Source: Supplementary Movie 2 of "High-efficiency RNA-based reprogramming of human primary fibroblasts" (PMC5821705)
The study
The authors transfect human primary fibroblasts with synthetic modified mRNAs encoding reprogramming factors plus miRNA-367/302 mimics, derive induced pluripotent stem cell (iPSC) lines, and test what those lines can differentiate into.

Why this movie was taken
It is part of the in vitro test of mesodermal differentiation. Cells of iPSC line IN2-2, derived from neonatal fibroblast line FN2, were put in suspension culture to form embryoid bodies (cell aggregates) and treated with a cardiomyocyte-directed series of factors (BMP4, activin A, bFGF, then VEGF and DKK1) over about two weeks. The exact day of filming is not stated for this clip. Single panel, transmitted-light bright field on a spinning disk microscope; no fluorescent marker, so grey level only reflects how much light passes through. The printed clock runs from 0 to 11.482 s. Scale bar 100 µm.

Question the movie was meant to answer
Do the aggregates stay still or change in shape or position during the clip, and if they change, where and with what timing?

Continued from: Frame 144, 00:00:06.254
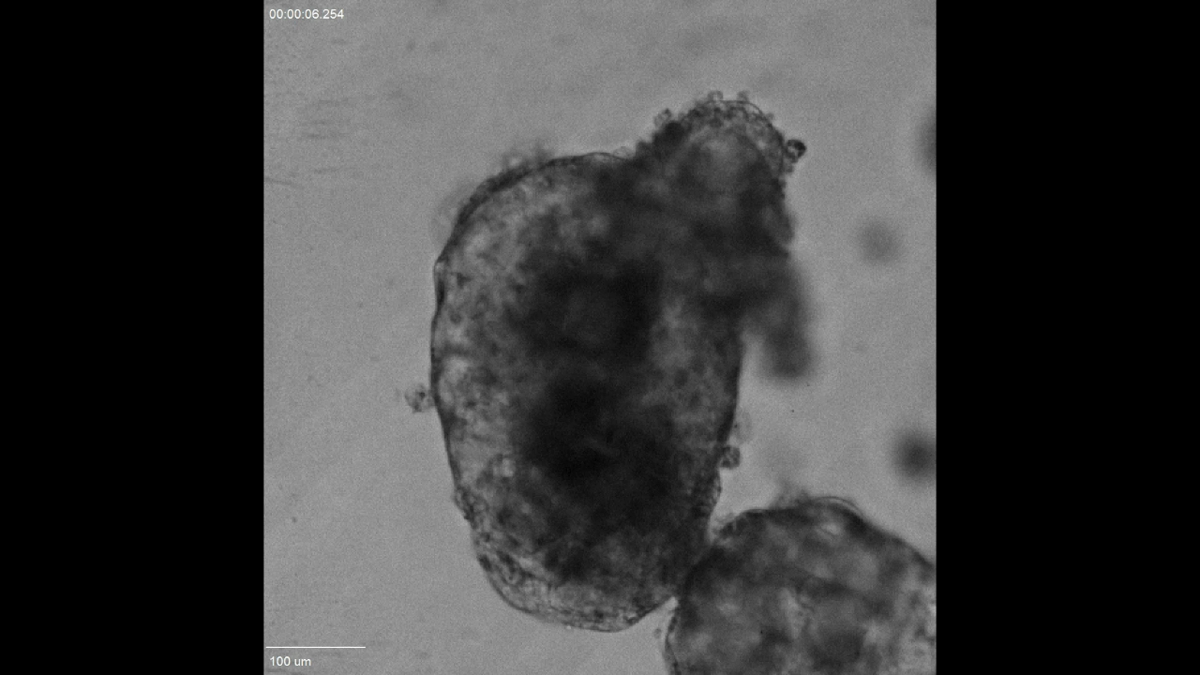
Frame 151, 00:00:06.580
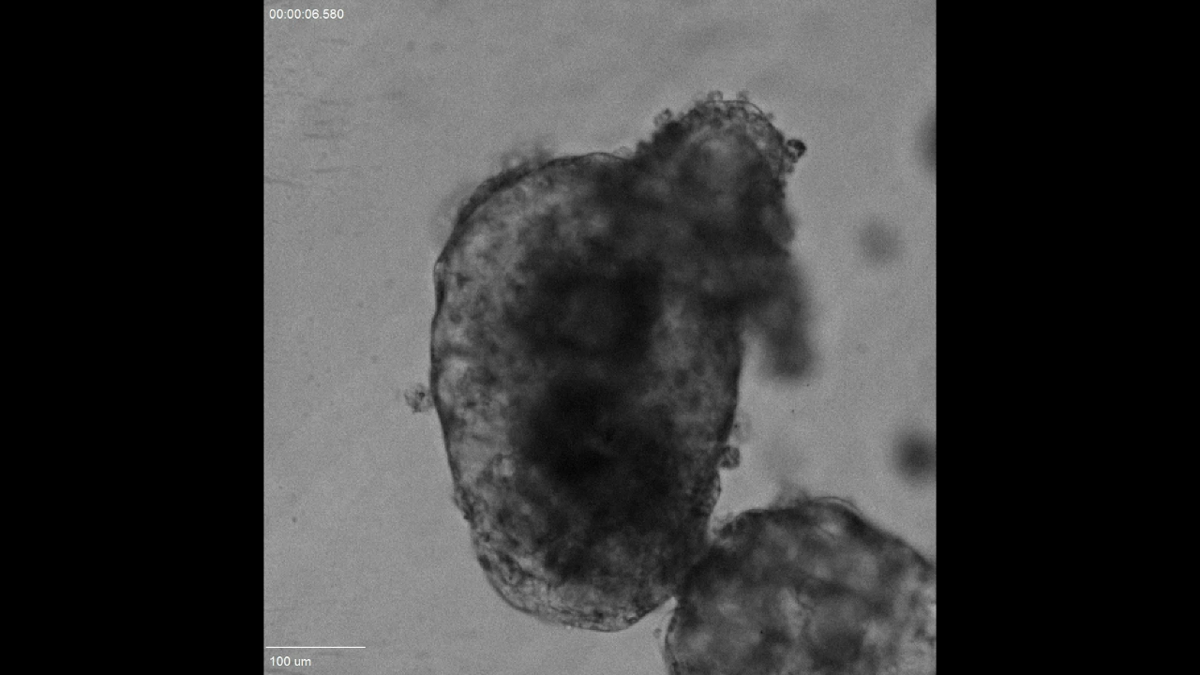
The embryoid body is settling into rest after its third contraction. Over this 0.33 s the upper core's edge moves a further 0.5 µm or so toward the arm, and the arm eases about 0.7 µm outward from the main body. These shifts are small, but they continue the recoil in its own direction. The lobe's rounded cell and the touching aggregate make the last few tenths of a micrometre of their return, the opposite wall holds still, and no new pull begins.

Most of the recoil had therefore happened by 6.254 s. The remainder is probably viscoelastic neighbouring tissue easing back, or the last crossbridges detaching as calcium falls, rather than renewed shortening. No extra twitch follows the release, as expected if the cardiomyocytes, assuming they drive the beat, have finished one action potential and await the next pacemaker trigger. This short pause cannot yet test the rhythm.

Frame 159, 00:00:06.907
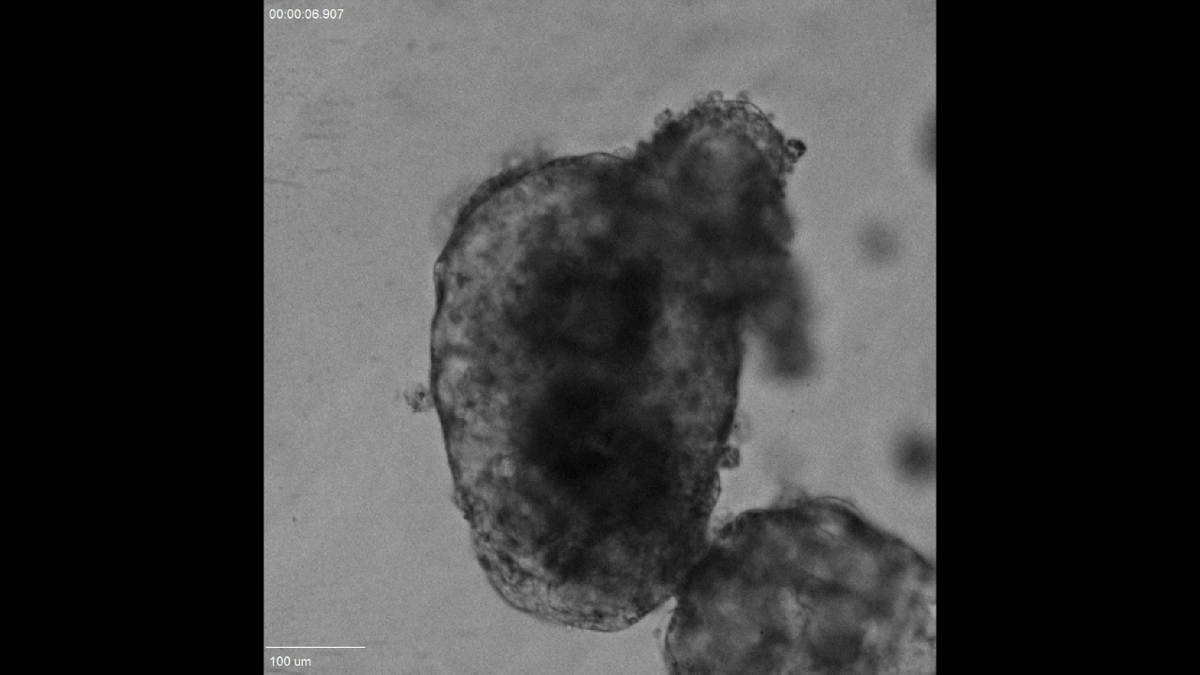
The embryoid body is at rest. Over this 0.33 s the arm, the notch beneath it, the upper core's edge and the lobe with its rounded cell all hold position to within a few tenths of a micrometre, and the opposite wall and touching aggregate are equally still. The slight settling seen at 6.580 s has all but ended, so the last of the recoil is now over.

The region has now stayed nearly or fully relaxed for about 0.65 s since the third release, with no extra twitch, just as it did after the second. If cardiomyocytes drive the beat, they are probably in diastole, with low calcium and few engaged crossbridges while pacemaker-like cells drift toward threshold; bright field shows none of this. The quiet is expected at this phase and does not yet test the rhythm, which still predicts a pull near 7.9 to 8.5 s.

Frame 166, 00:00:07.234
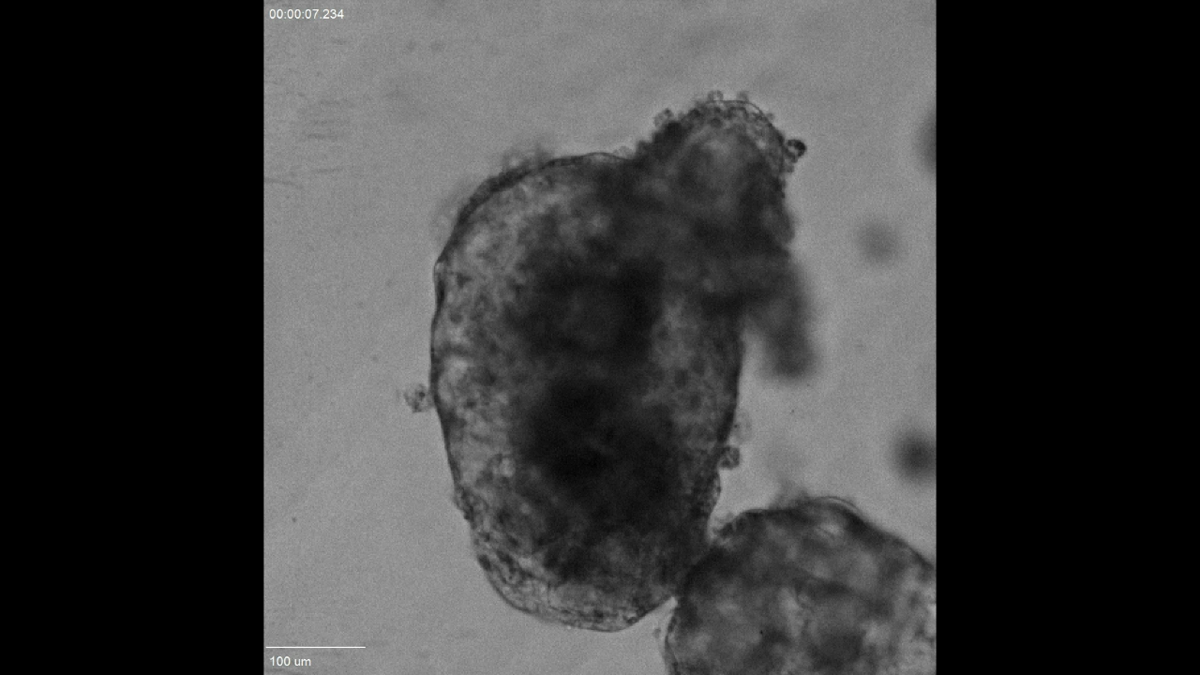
The embryoid body is still at rest, about 1 s after its third release. Over this 0.33 s the arm and the lobe with its rounded cell hold their relaxed positions, and the upper core's edge shows no clear retraction. The surface layer on the opposite wall keeps its outline to within about a micrometre. Faint differences in the grain of the paler rim beneath it come without displacement of the wall, so they do not show that contraction has spread there.

Quiet is what the rhythm predicts at this phase, with the next pull not due until about 7.9 to 8.5 s. If coupled cardiomyocytes drive the beat, they have probably recovered from the last action potential and are waiting for a pacemaker trigger rather than still relaxing. The lack of an early twitch fits that reading, but does not yet test the rhythm.

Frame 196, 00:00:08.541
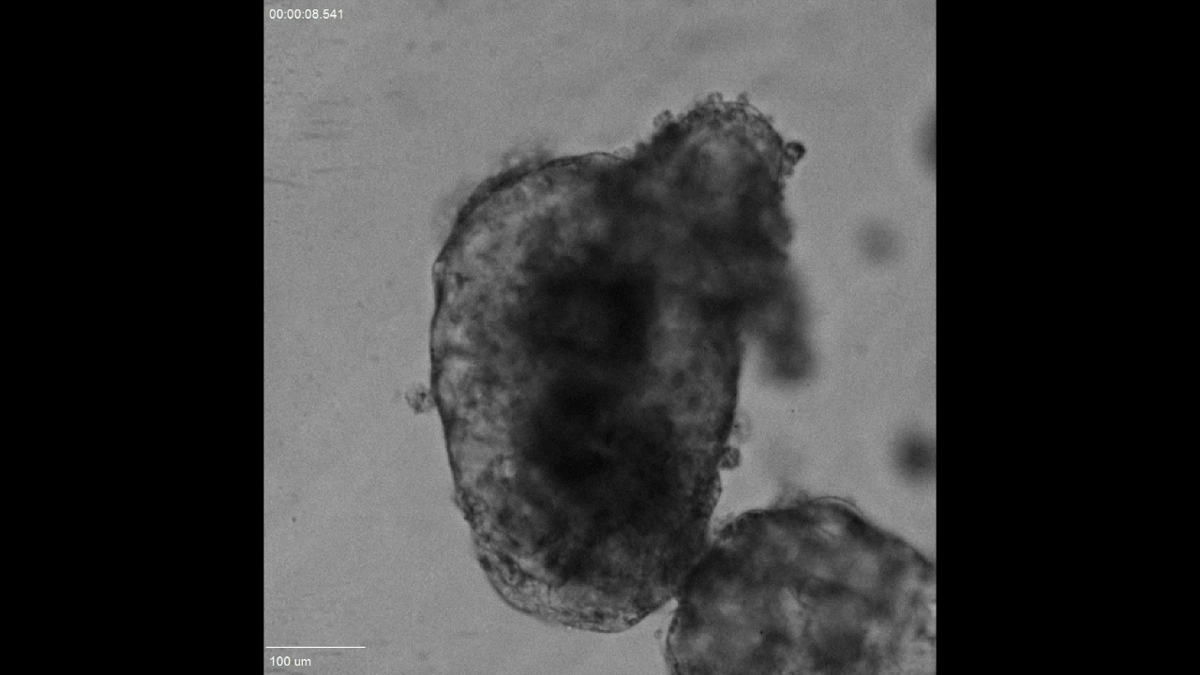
The embryoid body contracts a fourth time, late in the predicted window. The upper core, lobe and arm hold their relaxed shape until about 8.21 s; by 8.541 s the core's edge facing the arm has retracted by roughly 5 to 6 µm and its corner has softened and dropped toward the far end. The lobe's rounded cell is carried about 2.3 µm toward the main body. The opposite wall again bulges outward, and the far end and touching aggregate are pushed, each by about 1 µm.

The first and fourth pulls were caught at almost the same displacement everywhere, which puts the mean period near 2.5 s, or 24 per minute. All four onsets, allowing for the 0.33 s sampling, fit one period of about 2.45 to 2.6 s, though small beat-to-beat variation could still be hidden. Such regularity is best explained by an intrinsic pacemaker, probably nodal-like or immature cardiomyocytes whose slow diastolic depolarisation repeatedly recruits the same coupled cells. The unchanged site and direction argue against competing foci. Cardiac identity remains inferred, and this pull's recoil is still to come.

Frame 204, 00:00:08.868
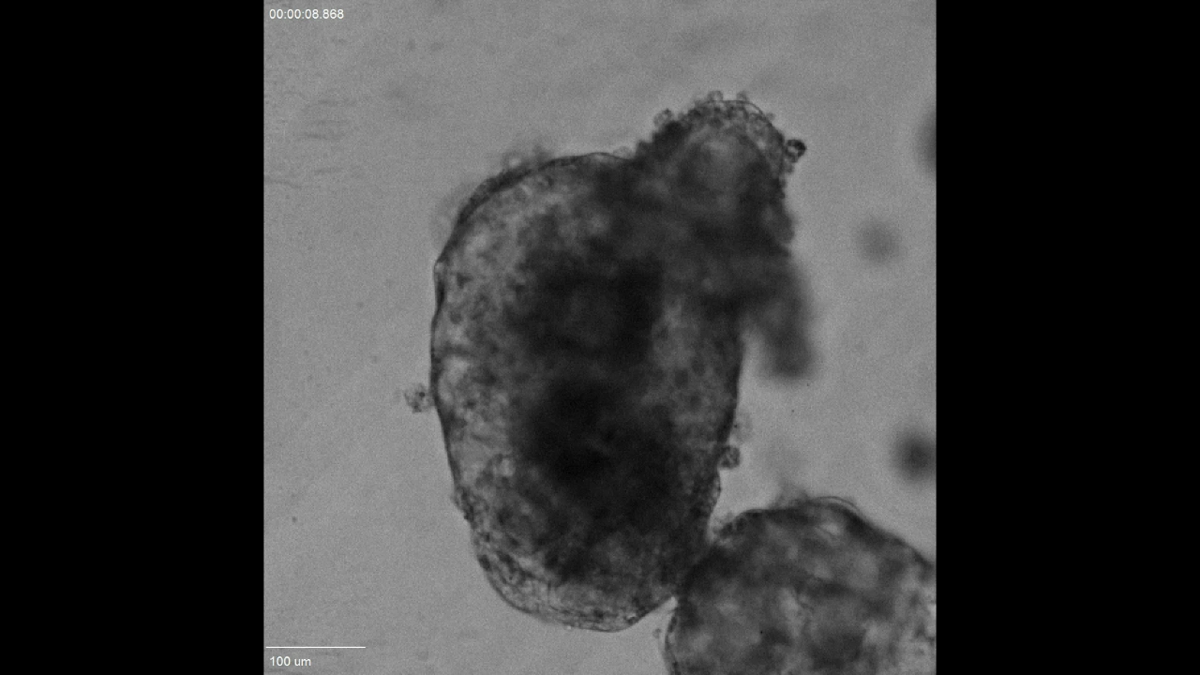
The embryoid body releases its fourth contraction, closing a fourth contraction-relaxation cycle. Within 0.33 s the upper core's edge slides back toward the arm by roughly 5 to 6 µm, and its softened corner lifts again. The lobe carries its rounded cell about 2.3 µm away from the main body, and the arm and the notch beneath it shift about 2 µm toward the lobe. The opposite wall, far end and touching aggregate recover from their displacements of about 1 µm.

Recoil ends at the same resting shape each time, so the contractile cells and the tissue they load seem unchanged from beat to beat. The short shortened phase also fits the earlier pulls, with no sign of fatigue or prolonged contraction. If cardiomyocytes drive it, repolarisation and calcium removal have probably let crossbridges detach, and stretched or compressed neighbours help restore the resting shape. The rhythm now predicts a fifth pull near 10.7 to 11.1 s.

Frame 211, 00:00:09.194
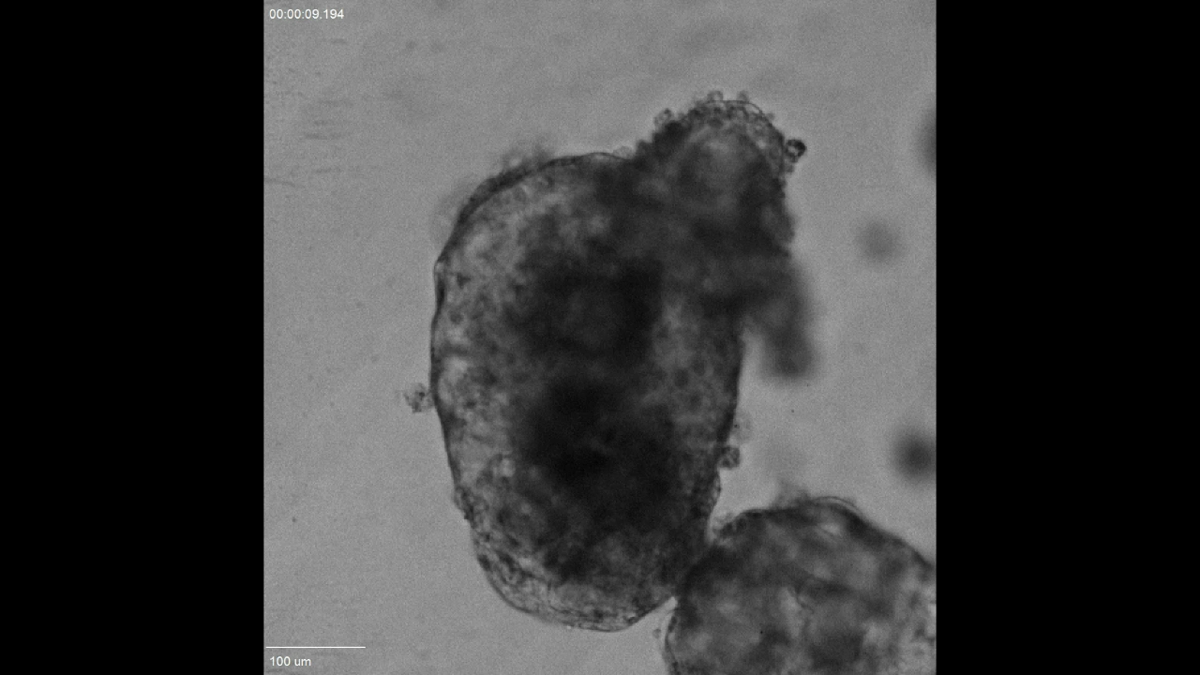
The embryoid body is back at rest after its fourth contraction. Over this 0.33 s the upper core's edge and the lobe with its rounded cell keep the positions they recoiled to, while the arm eases outward by about 0.3 µm, the same small tail that followed the earlier pulls. The opposite wall, the outline of the touching aggregate and the free-floating clumps hold still.

The recoil of the contracting region was therefore essentially complete by 8.868 s, with no extra twitch, as after the earlier pulls. If cardiomyocytes drive the beat, calcium has probably fallen low enough for most crossbridges to detach, and pacemaker-like cells are beginning another slow depolarisation, though bright field shows neither. Quiet is expected this early in the cycle, so the rhythm's real test remains the fifth pull predicted near 10.7 to 11.1 s.

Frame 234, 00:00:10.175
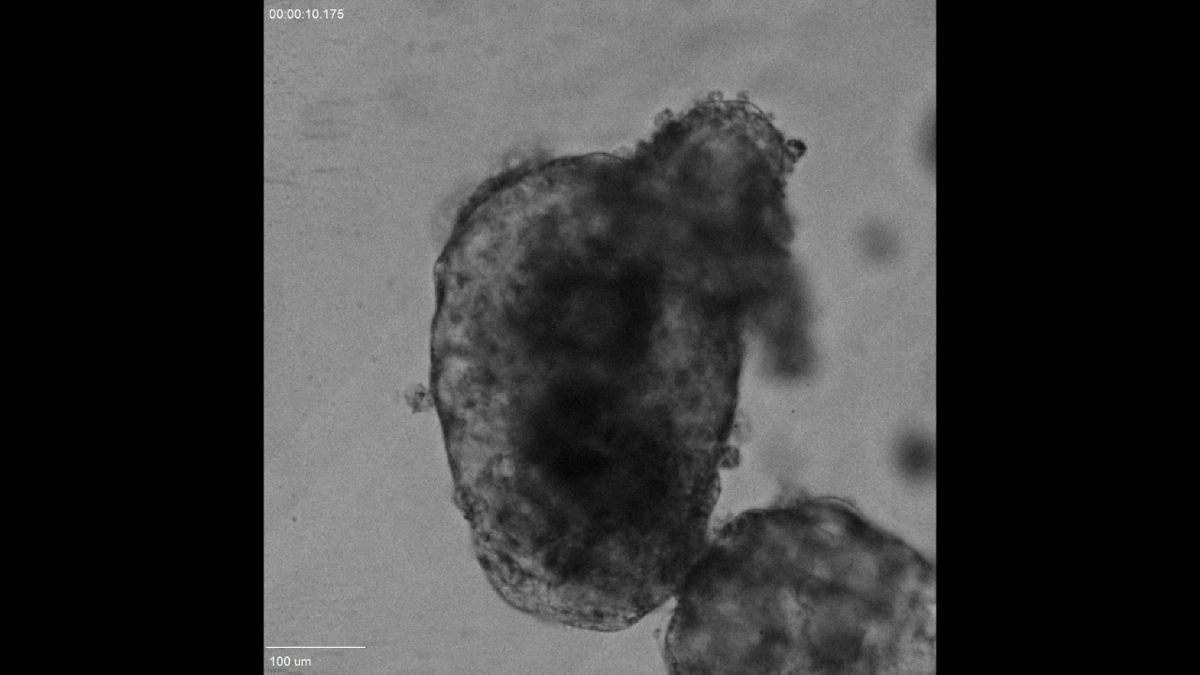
The embryoid body stays at rest through this whole interval. For almost 1 s the upper core's edge, the lobe with its rounded cell, and the arm hold their relaxed positions to within about half a micrometre. The surface layer on the opposite wall and the touching aggregate do not move either.

The region has now been relaxed for about 1.3 s since the fourth release, with no early or partial twitch. If cardiomyocytes drive the beat, they have probably had time to recover their excitability, so the continued quiet suggests they are waiting for a pacemaker trigger. That fits slow diastolic depolarisation setting the rate, though bright field cannot show voltage or calcium. The opposite wall is still only between pulls; during each pull it bulged outward by up to about 1 µm and then sprang back. It is therefore probably displaced passively by the contracting core, with the looser rim taking up some of the strain. This rest agrees with the rhythm, and a fifth pull is still expected near 10.7 to 11.1 s.

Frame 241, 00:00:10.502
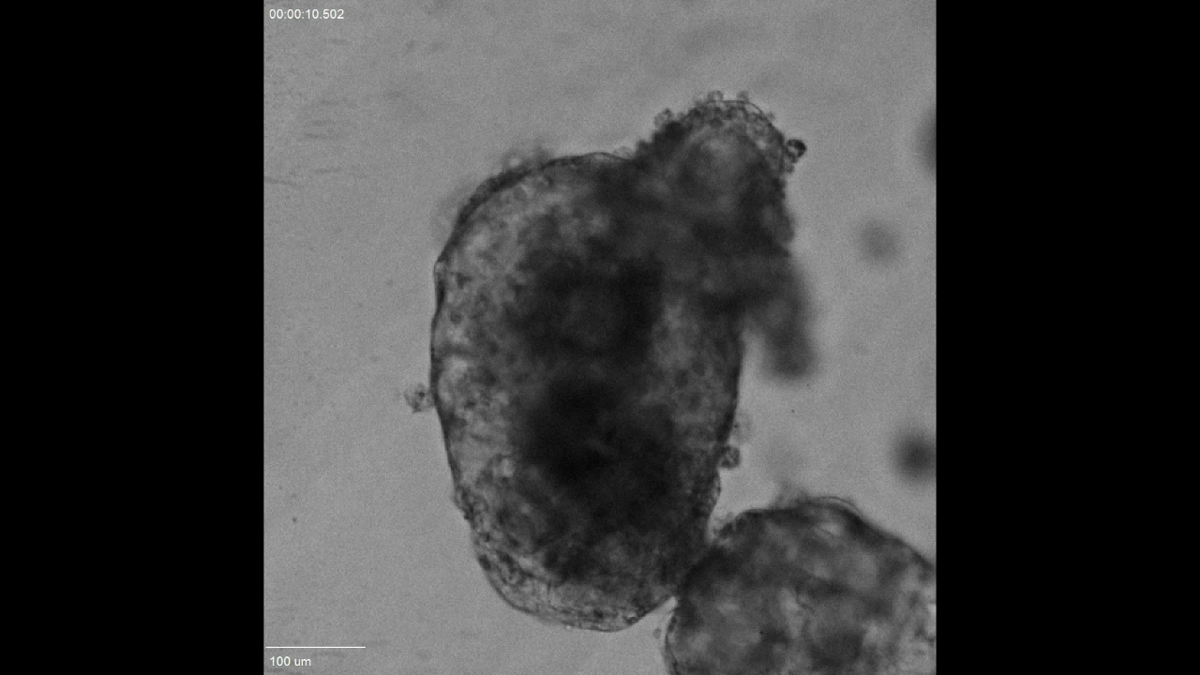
The embryoid body is still at rest. Over this 0.33 s the upper core's edge keeps its sharp corner, and the lobe with its rounded cell, the arm, the opposite wall and the touching aggregate all stay within about 0.3 µm of their relaxed positions. The tissue along the core's border toward the far end does not shift either.

The region has now been relaxed for about 1.6 s since the fourth release, with no early or partial twitch. If cardiomyocytes drive the beat, they have probably recovered from the last action potential, and pacemaker-like cells are close to the end of their slow depolarisation, though bright field shows neither. The fifth pull has not begun, which agrees with a period of about 2.5 s and with an onset expected near 10.7 to 11.1 s. A twitch here would have pointed to variable firing; the quiet instead supports a steady trigger.

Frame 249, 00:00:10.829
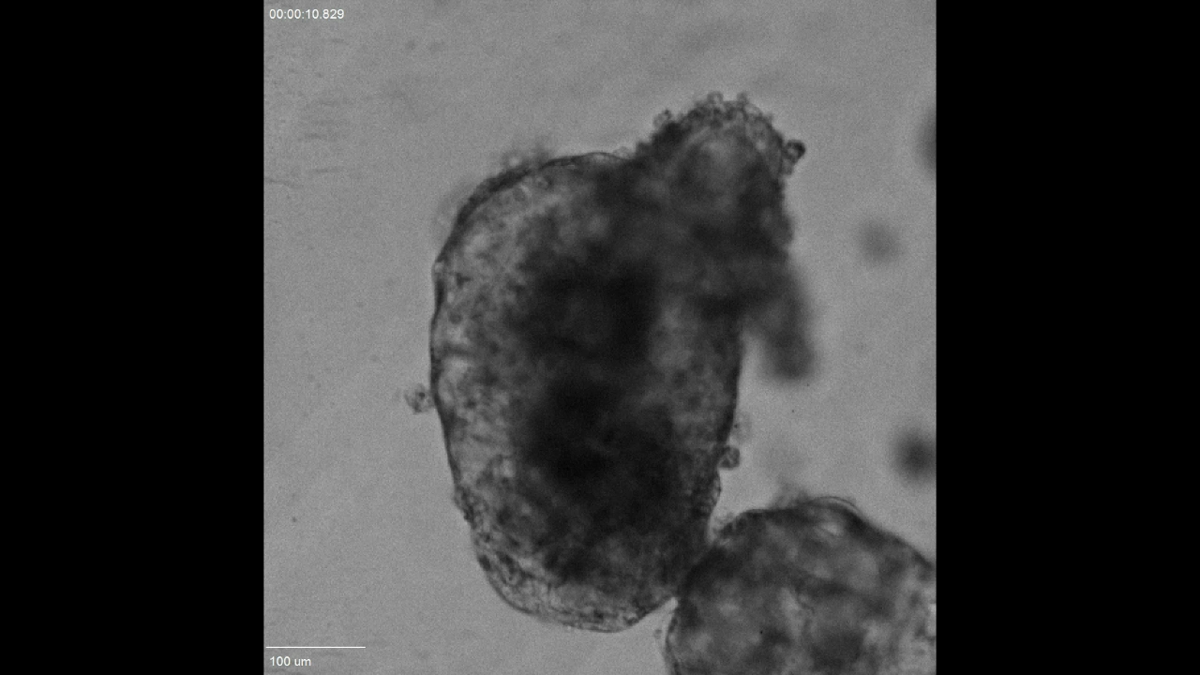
The embryoid body is now clearly in its fifth contraction. Within 0.33 s the upper core's edge facing the arm retracts by roughly 3 to 4 µm, and its corner softens and drops toward the far end. The lobe's rounded cell is carried about 1.5 µm toward the main body, while the lobe's thin surface layer blurs, probably because it is moving fast or tilting out of focus. The opposite wall already bulges outward by about 0.8 µm, but the arm has moved only about 1 µm, and the far end and touching aggregate by half a micrometre or so. The smaller shift than in the fourth pull therefore probably means that this one was caught while still rising, not that it is weaker.

With onset after 10.502 s, all five pulls fit about 2.45 to 2.53 s, or roughly 24 per minute, although small variation could hide within the sampling. That regularity strengthens the case for one pacemaker focus recruiting the same coupled cells, probably cardiomyocytes. Recoil is still to come.

